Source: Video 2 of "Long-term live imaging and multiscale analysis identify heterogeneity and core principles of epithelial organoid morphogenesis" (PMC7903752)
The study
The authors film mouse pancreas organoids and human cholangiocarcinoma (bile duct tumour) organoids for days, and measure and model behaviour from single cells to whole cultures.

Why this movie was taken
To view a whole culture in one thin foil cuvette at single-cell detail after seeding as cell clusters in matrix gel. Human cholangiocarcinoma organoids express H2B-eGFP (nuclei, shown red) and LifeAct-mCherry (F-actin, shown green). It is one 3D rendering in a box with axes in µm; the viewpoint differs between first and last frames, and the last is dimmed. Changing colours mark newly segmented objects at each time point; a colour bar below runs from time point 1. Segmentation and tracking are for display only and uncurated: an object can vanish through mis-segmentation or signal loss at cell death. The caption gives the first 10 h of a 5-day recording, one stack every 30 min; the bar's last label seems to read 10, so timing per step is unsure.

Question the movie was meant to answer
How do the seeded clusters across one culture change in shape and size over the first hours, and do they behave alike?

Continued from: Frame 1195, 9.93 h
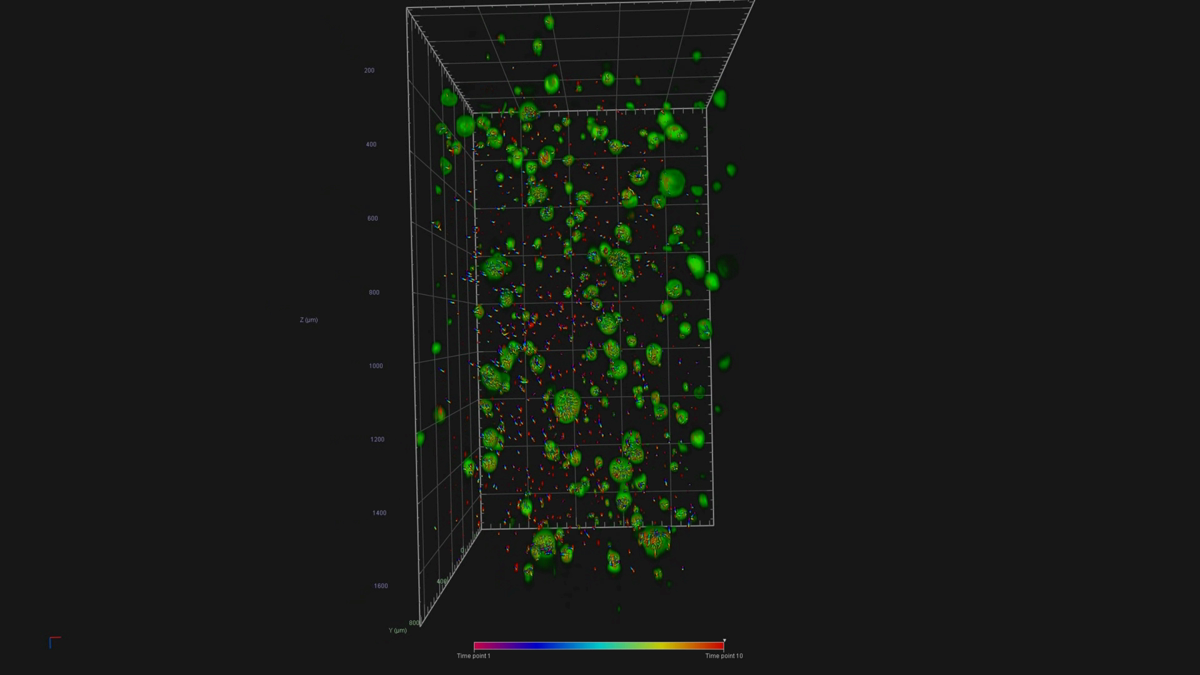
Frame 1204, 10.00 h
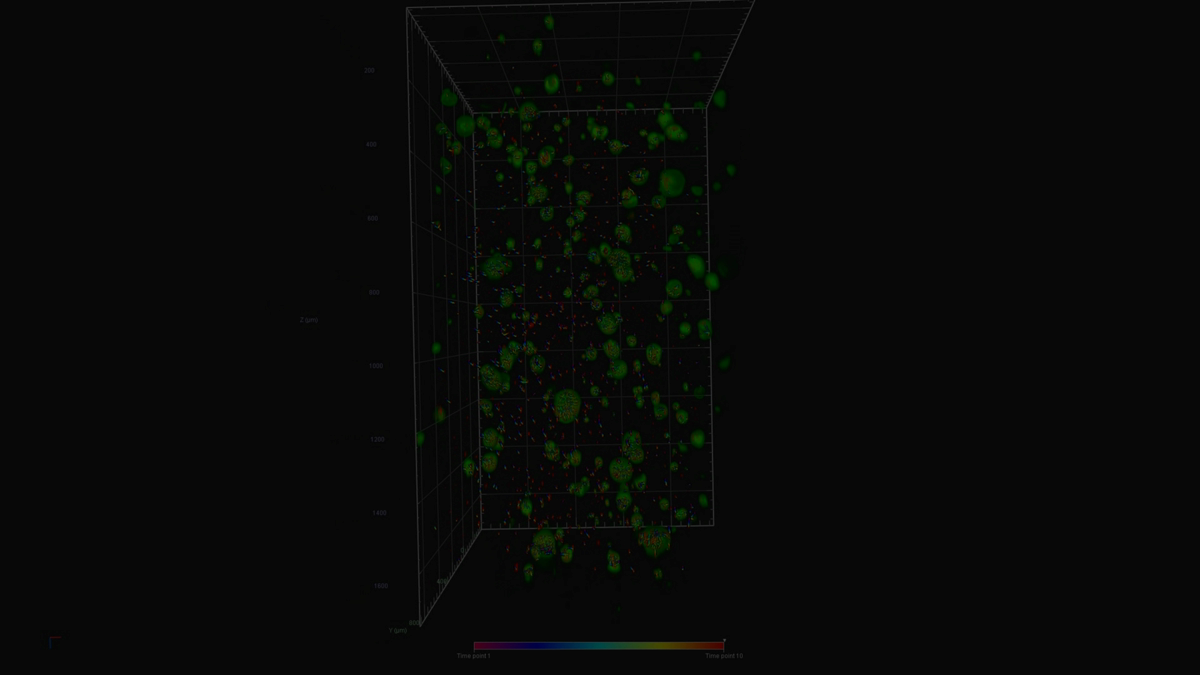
The organoids do nothing new here: culture time stays at time point 10, and every body keeps its shape and place while LifeAct, H2B and the reference box dim together. That shared fade excludes reporter loss or cell death as its cause.

One large, smooth organoid near the edge of the gel is worth noting before it darkens. Its LifeAct is somewhat stronger toward the rim than in the middle, as an epithelial wall around a lumen would look, but almost none of its nuclei are marked, so neither a cavity nor its growth history can be confirmed. Well-tracked organoids of similar size carry dozens of markers, so it is probably under-segmented rather than empty of nuclei.

At one stack per 30 min, ten time points would span 4.5 h rather than 10 h. The pace supports this: in the study's companion recording of the same organoid type, which carries a clock, fragments round up mostly within the first 30 min and hollow actin-walled organoids are clear by about 3.5 to 4.5 h. Either span is short for division to explain the strong swelling, so fluid uptake remains the likelier driver.

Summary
Human cholangiocarcinoma fragments probably reseal into epithelial organoids: cortical actomyosin and cell contacts compact them, then fluid secreted into a closed lumen may stretch the wall. The movie replays the same ten time points forward and backward, so frame labels are not culture time; at one stack per 30 min the sequence spans about 4.5 h, and its pace matches a clocked companion recording, though the caption says 10 h. At 0.00 h the culture holds many bean-shaped or lobed clusters. The largest rounding comes in the first step, and shapes change little after time point 5; one cluster visibly draws its nuclei together first (4.34 h). From about time point 5, that cluster's nuclei move outward to about 1.8 times their tightest width without a matching rise in markers (5.61 h). A round cluster widens by about a fifth between time points 5 and 8 and keeps growing to 10 (7.38–7.93 h), while an elongated group stays irregular. Division seems too slow to explain this, but no lumen is resolved here. Later size changes, from 7.96 h, are viewpoint only, and the final darkening is a fade-out.

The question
The movie answers it partly. Clusters largely share early compaction but do not swell alike: comparing 0.00 h with 9.93–10.00 h, most become rounder, some enlarge strongly and others stay small or lobed, without widespread fusion. The round, two-lobed and elongated bodies at 7.38 and 7.96 h show this divergence best, with lone nuclei as a size reference; 4.34–5.69 h shows one cluster tightening, then expanding. Population-wide rates remain unclear because the viewpoint changes, segmentation is uncurated, some bodies carry few markers and step timing is not stated in the movie. The mechanism, fluid filling or cell spreading, is not settled by this movie, although hollow actin-walled organoids in the companion recording of the same organoid type favour lumen filling.

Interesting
First, one cluster contracts by more than a quarter in a single step before swelling. This could be actomyosin compaction that helps sealing, or a leaking lumen deflating. I am fairly confident of the contraction, not its cause. Myosin inhibition, with a lumen dye and junction marker, would separate them.

Second, the elongated group contains LifeAct yet barely swells (7.38–7.96 h). It may lack a sealed lumen, or secrete little. The difference is fairly clear, the cause a guess. Dye exclusion would test sealing, and forskolin swelling would test secretory capacity. Forskolin alone would not show that CFTR is needed: human gallbladder organoids swell by about 10% within an hour of forskolin, and still swell when CFTR is defective (PMC9171199), so a channel inhibitor or chloride removal should be added. Comparing cell number at seeding with later swelling would test the role of size.

Third, many isolated H2B objects mostly lack a clear actin coat and build no visible clusters. They may be nuclear remnants or weakly labelled single cells; I am unsure which. A membrane dye with a viability stain, followed over the five days, would show whether any are living cells that found organoids.

